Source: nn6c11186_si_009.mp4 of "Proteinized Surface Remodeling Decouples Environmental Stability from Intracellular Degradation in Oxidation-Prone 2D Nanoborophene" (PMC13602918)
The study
The authors coat borophene (BPH), thin boron sheets that oxidise easily, with human serum albumin to make proteinized borophene (PBPH), and compare how the two behave outside and inside A549 human lung cancer cells.

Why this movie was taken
It follows live, unlabelled A549 cells treated with PBPH (probable treatment) by holotomography. Grey level reports refractive index, brighter meaning higher; there is no fluorescent marker. Untreated cells also contain bright, high-index lipid droplets, so a bright spot is not necessarily the material. Single panel, marked XY. The printed clock runs from 00:28:00 (frame 15/361) to 04:58:00 (frame 150/361), which works out at 2 min per frame. The view changes magnification: scale bar 10 µm at first, 5 µm at the end.

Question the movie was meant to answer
How do the cells and the material around and inside them behave over these hours?

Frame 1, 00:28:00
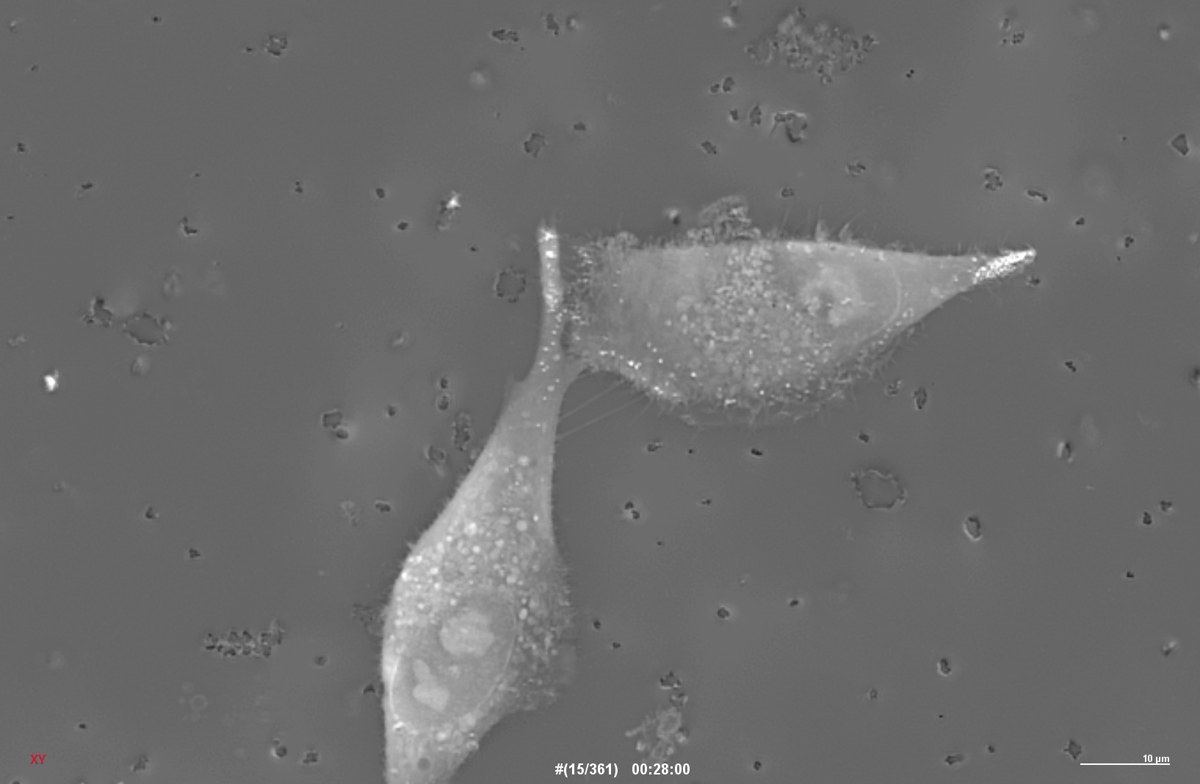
These are two living A549 cells, a lung adenocarcinoma line derived from alveolar type II-like epithelium. Such cells crawl by pushing out actin-rich protrusions, adhering, and pulling in the rear, while endocytosis carries material from the surface into endosomes and lysosomes. The experiment asks how that machinery deals with albumin-coated borophene (probable treatment), and whether the cells tolerate it.

At 28 minutes both cells look alive: they are attached and elongated, and the lower cell has a smooth nuclear outline around two dense, protein- and RNA-rich nucleoli. Round vesicles crowd the cytoplasm beside each nucleus, probably a mix of endosomes, lysosomes and lamellar-type bodies, with the brightest dots likely lipid droplets. Similar high-index granules pack the narrow tips of both cells; they could be lipid or internalised material, and index alone cannot decide.

Fine spikes, probably filopodia and retraction fibres, fringe both cells. The lower cell's process runs alongside the blunt end of its neighbour, and thin straight threads span the gap, perhaps retraction fibres left by earlier contact or membrane nanotubes. Scattered clumps lie outside the cells, mostly low-index with a few very bright; which of them are borophene is uncertain. One still cannot show migration direction or uptake.

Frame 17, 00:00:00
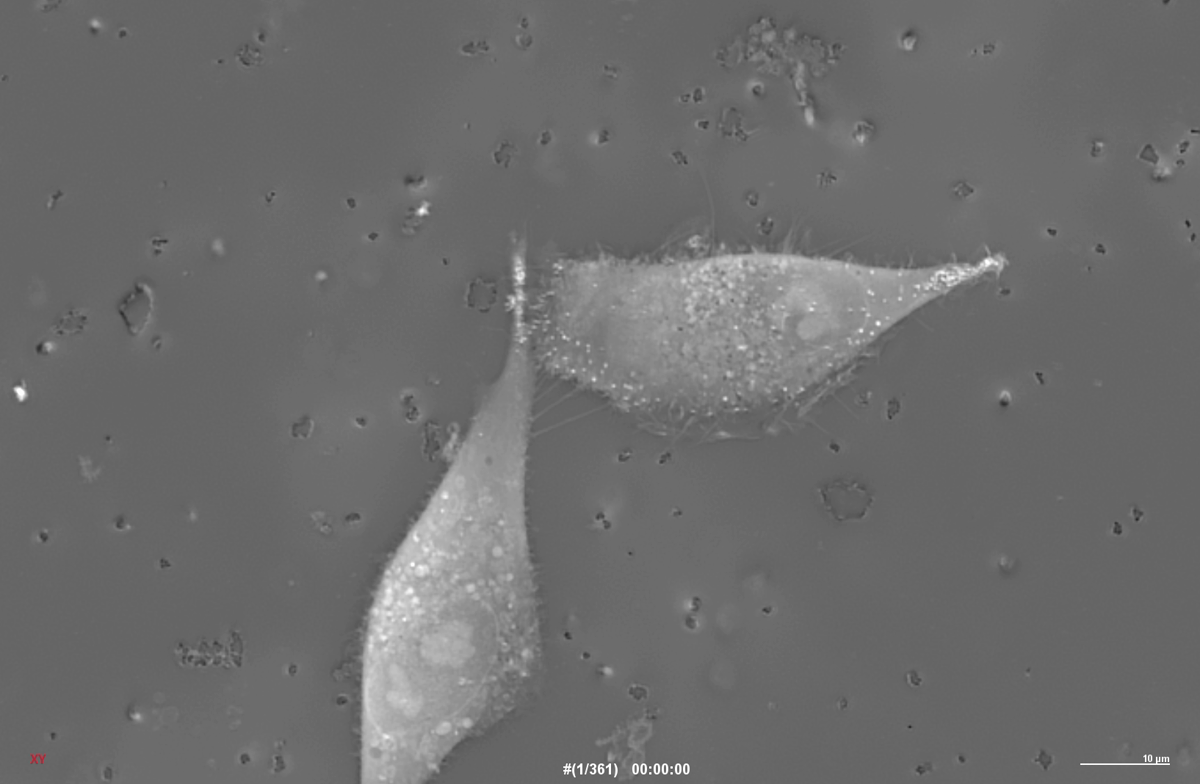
The clock has gone back to the start: the 28-minute view was a held still, so it shows what these cells become, and real change runs from this frame to that one. The cells mostly rearrange in place over those 28 minutes. Both tips keep their positions against the surrounding clumps once stage drift is allowed for, so neither cell migrates appreciably.

At time zero the upper cell is probing its surroundings: a slender filopodium about 9 µm long reaches from its upper margin toward an outlying clump, and is gone by 28 minutes. The lower cell's process is thinner, with granules confined near its end. By 28 minutes it is thicker and granules extend into its neck, probably through cytoplasm flow and motor-driven transport. In the upper cell, scattered bright granules become densely packed in the narrow tip, perhaps by transport, tip contraction or a focus change.

The bridging threads already exist here, so the later approach of the upper cell's lower corner did not create them. A small folded deposit on the upper cell's edge roughly doubles in area by 28 minutes, either captured material or growing membrane folds; internalisation is not shown.

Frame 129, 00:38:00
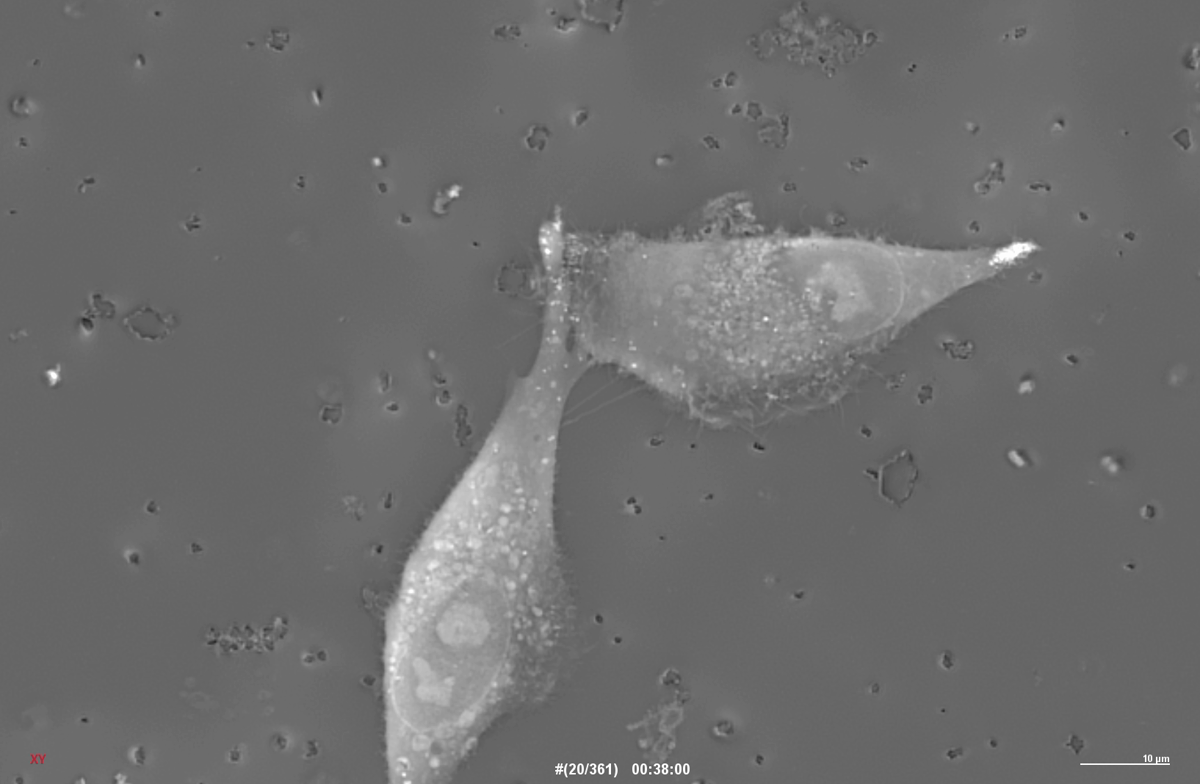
The two cells now join along a broad contact, probably by adhering after membrane protrusions met. The upper cell's lower corner first touches its neighbour's process at about 18 minutes; by 26 to 38 minutes this widens into a smooth web, leaving a small gap beside it. In other epithelial cells, cadherins and actin hold and widen such contacts, but neither is visible here, and nothing shows that the cells have fused. The older threads persist below the web. The process thickens as bright granules appear progressively along its neck, probably carried along microtubules.

The upper cell also handles settled clumps. Its upper-margin filopodium swings onto one clump by 4 minutes, spreads into a forked strand linking two by 8 to 10, then shortens by 12. The nearer clump turns and moves about 1 µm to the cell edge by 20 minutes, then leaves it by 22, when a similar clump appears about 6 µm away. The cell therefore probably tugs the clump and loses it; uptake is not shown.

The edge deposit grows steadily from the start and has about doubled by 38 minutes with no clump seen landing on it, which favours membrane folding, though the drifting focal level could contribute.

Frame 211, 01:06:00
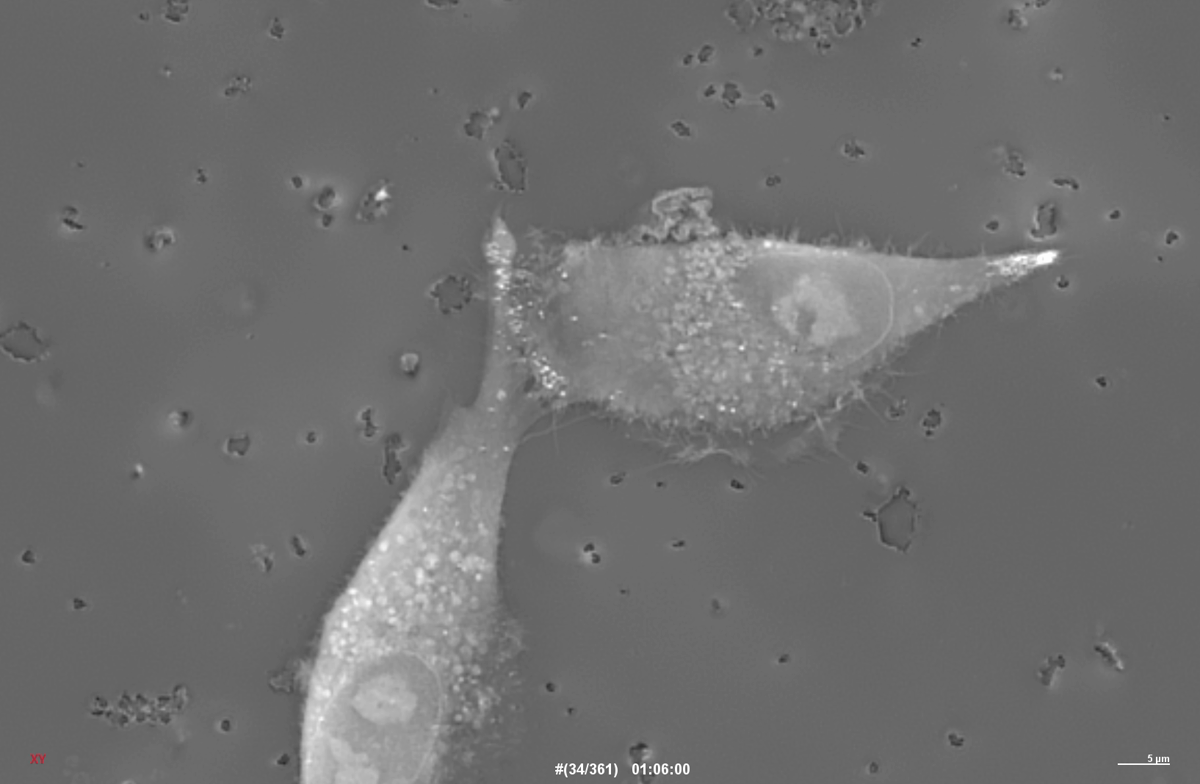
The joined cells are moving their vesicles around while holding position; the distance between their far tips stays near 55 µm once the closer zoom is allowed for. Bright granules thin out in the lower cell's neck by about 50 to 56 minutes, while others line the shared border at 52 to 54 and again from 60 minutes. By 66 minutes they form a chain ending in a cluster at the upper cell's lower corner. Motor-driven transport may deliver them, but vertical movement into focus is as likely, and the optics cannot tell which cell owns each granule or whether any passes between them.

The small gap beside the web persists, so the contact is broad but incomplete. The lower cell's process tip swells into a granule-filled bulb capped by a fine point. At the upper cell's other end, the compact granule mass loosens into a streak. The edge deposit becomes denser and more folded, yet stays outside the cell, without visible uptake. The upper nucleus and its nucleolus remain intact; the lower nucleus, partly out of view by the end, shows no overt change.

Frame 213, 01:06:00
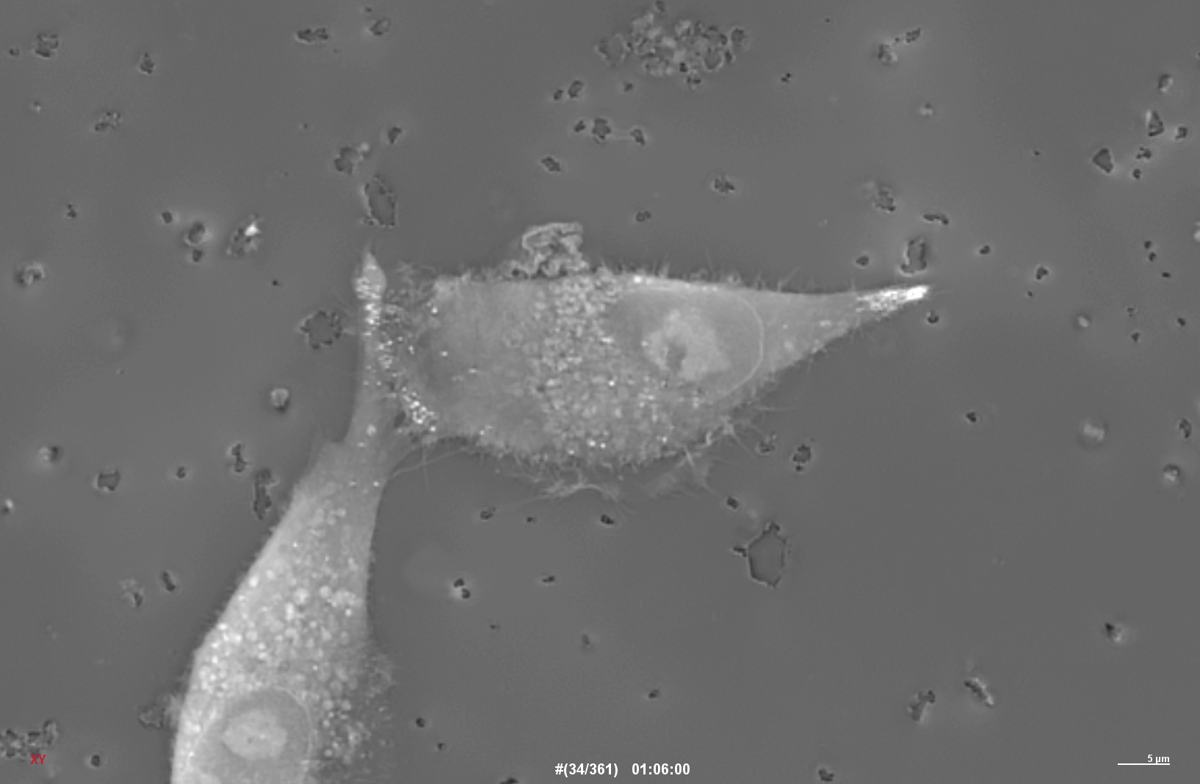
The cells have had no time to act here: the clock stays at 01:06:00 and the field simply slides across, carrying cells and surrounding clumps together. The granule chain, vesicle crowds and nuclei therefore show the same arrangement, and none of the displacement is migration.

A small dark gap still separates the lower cell's process from the granule cluster at its neighbour's lower corner. This spot is probably medium left between the membranes, though a trapped low-index clump could look similar.

More of a large mixed-index aggregate beyond the upper cell is now in view, lying well clear of both cells. Some of it may be borophene, but material at that distance is not being captured at this moment.

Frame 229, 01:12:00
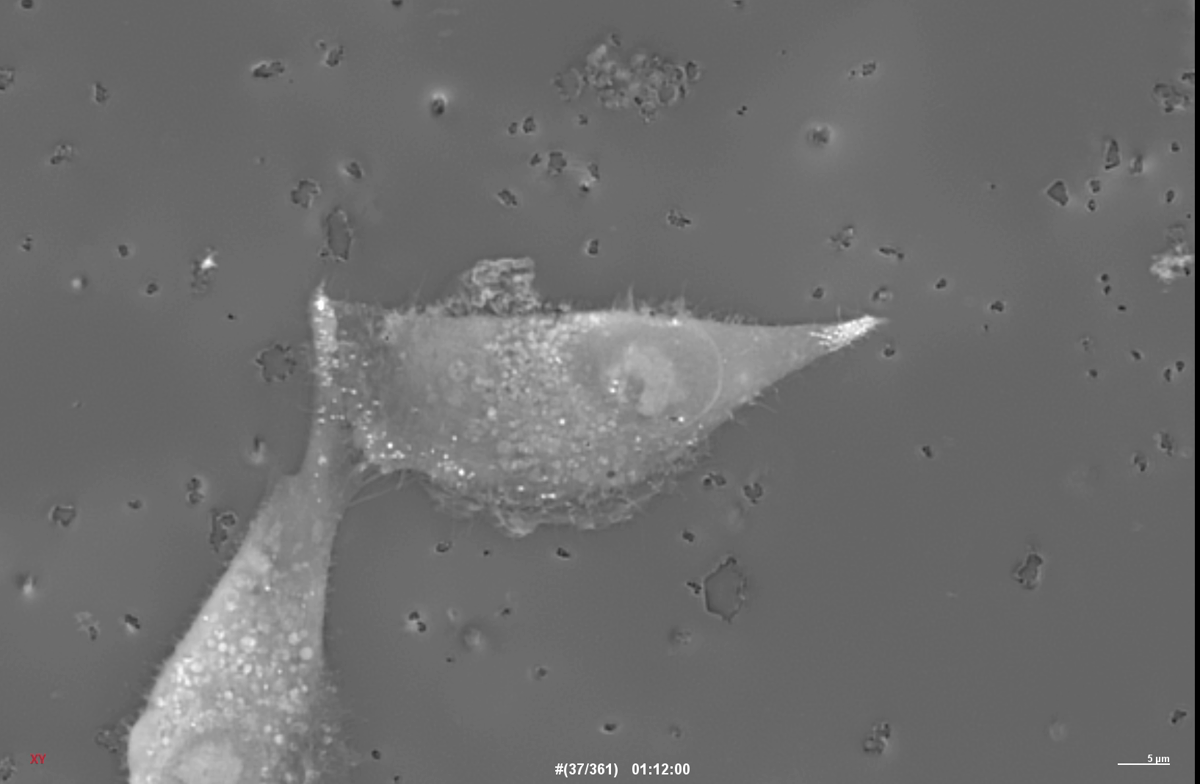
The upper cell is now redistributing its granules along its margin and ruffling its free lower edge, while both cells hold their positions relative to the surrounding clumps. The dense cluster at its lower corner breaks up: by 70 minutes granules string out along the lower border, and by 72 they reach well beyond the corner, probably by short motor-driven runs. Bright dots also appear over the nucleus, more likely lying above or below it than inside; a small focus change could contribute.

The spiky lower fringe becomes a folded, sheet-like rim, most clearly from 70 minutes. This is probably branched actin pushing the membrane into ruffles. Such ruffles can engulf fluid and particles, but no closing cup or captured clump is visible.

At the contact, the gap is crossed by short threads at 68 to 70 minutes and looks narrower at 72, but a dark patch remains, so the junction has not sealed. Higher up, a thin sheet spans from the blunt end toward the process tip, which narrows from a bulb to a point. The edge deposit remains outside.

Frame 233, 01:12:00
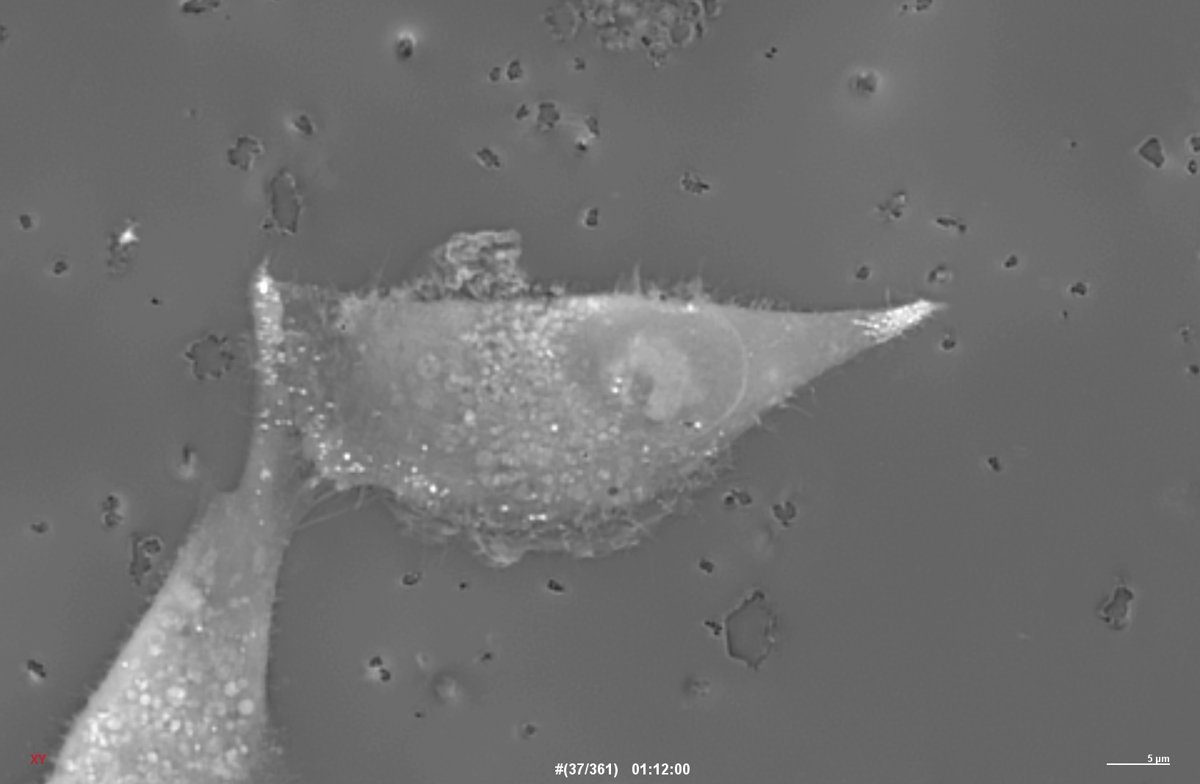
The cells have had no time to act: the clock stays at 01:12:00 and the view only enlarges, so the apparent widening between their tips is not stretching or migration.

The held moment does show how the vesicles are sorted. Small, bright granules crowd the lower cell's tip and the shared border, while larger, paler round bodies fill its main cytoplasm. A few granules sit almost in single file along the neck between them, as expected if motors carry them on microtubules, though a still cannot show movement. Some larger bodies have a brighter rim and duller centre, which fits endosomes or lysosomes better than solid lipid droplets.

A small low-index patch still lies beside the upper cell's lower corner, so the junction there is probably thin or incomplete rather than sealed. Fine threads below it still tether the two cells. The edge deposit remains outside the cell body.

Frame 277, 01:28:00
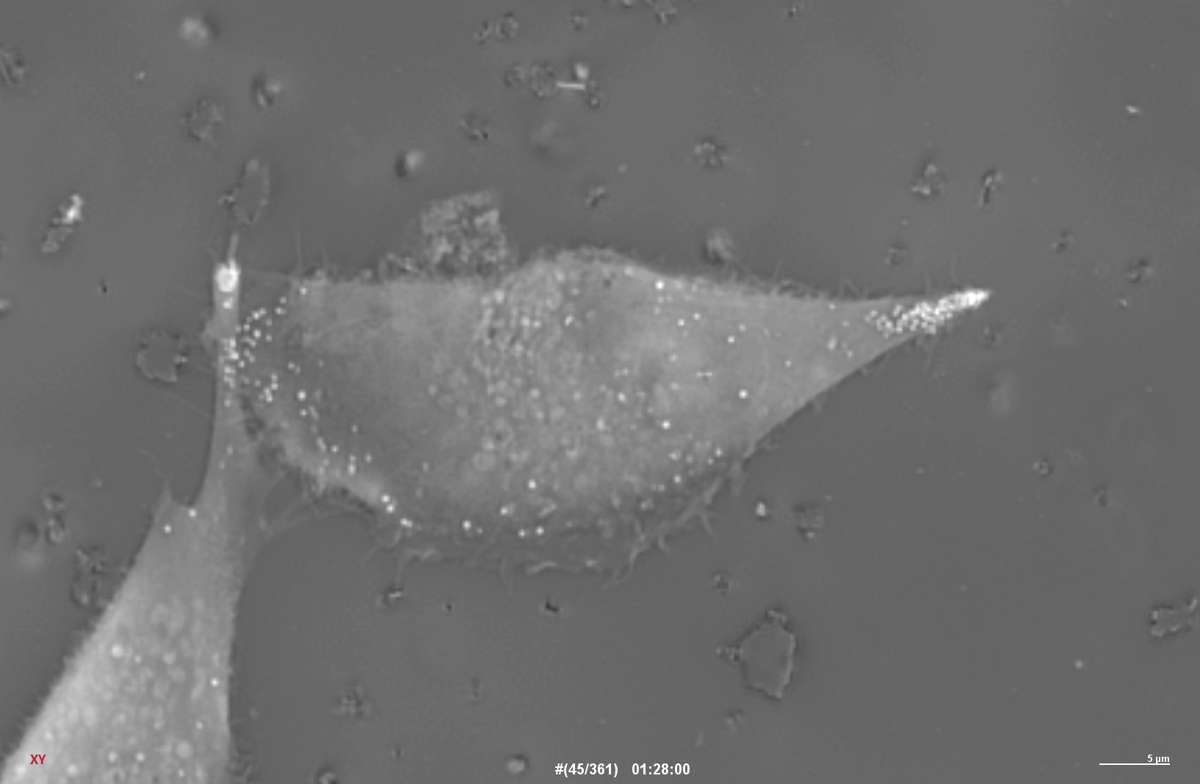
The upper cell pushes a rounded protrusion from its upper margin beside the deposit: a fuzzy bump at 78 minutes becomes a smooth bulge by 88, probably an actin-driven lamella or ruffle. The deposit stays outside the cell. Neither cell migrates; once the closer zoom is allowed for, their far tips remain about 55 µm apart.

The focal level shifts here, sometimes while the clock is held, which reveals how the cells are layered. At 78 minutes most bright granules vanish from the tips and shared border within a single time point, leaving a sharp nucleus and a carpet of short, microvillus-like projections. They return by 84 minutes as the nucleus fades, again partly at one held time. They therefore occupy a lower level than the mid-nucleus, probably the thin cytoplasm near the substrate, and such disappearances need not mean transport.

The lower cell's shoulder sharpens into a spike, probably a small retracting, still-anchored corner. Several small windows crossed by threads interrupt the junction by 88 minutes, so it is loosening rather than sealing.

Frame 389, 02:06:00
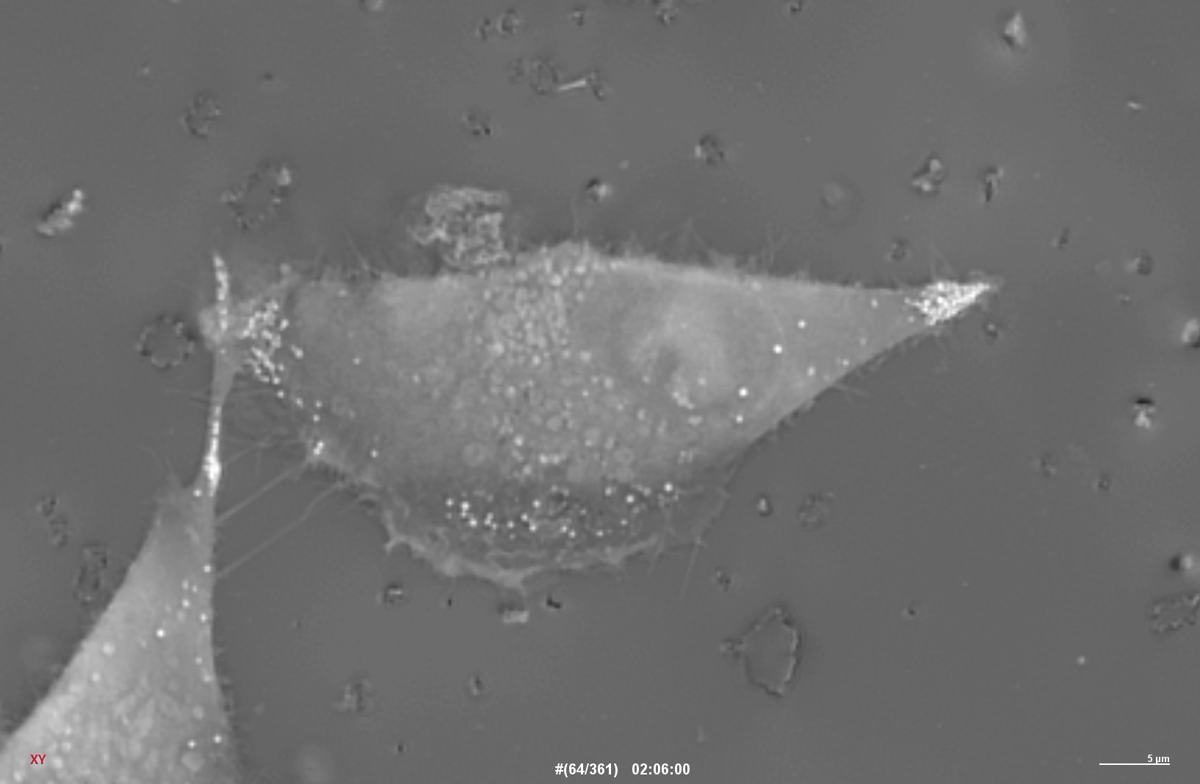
The upper cell spreads a thin lamella from its free lower edge, while the contact with its neighbour partly peels apart. A folded flap bursts out at 96 to 98 minutes, broadens into a crescent by 106 and still reaches several micrometres beyond the thick cell body at 126, probably pushed by branched actin and anchored by new adhesions. Bright granules collect in a band at its base, either transported there or drawn along with the cytoplasm. Its far tip stays put, so this is spreading without net migration.

Meanwhile the lower cell's neck thins and its edge pulls back, mostly between 90 and 106 minutes, probably under actomyosin tension. The web opens into windows and draws out into long, straight threads, most likely retraction fibres, leaving granule-rich contact only near the process tip. There, at 114 to 118 minutes, a granule-bearing patch appears on the far side of the neighbour's process and is drawn back by about 122, probably the blunt end briefly lapping over it.

The upper cell's nucleus, when in focus, keeps a smooth outline and large nucleolus, showing no overt death. The deposit remains outside.

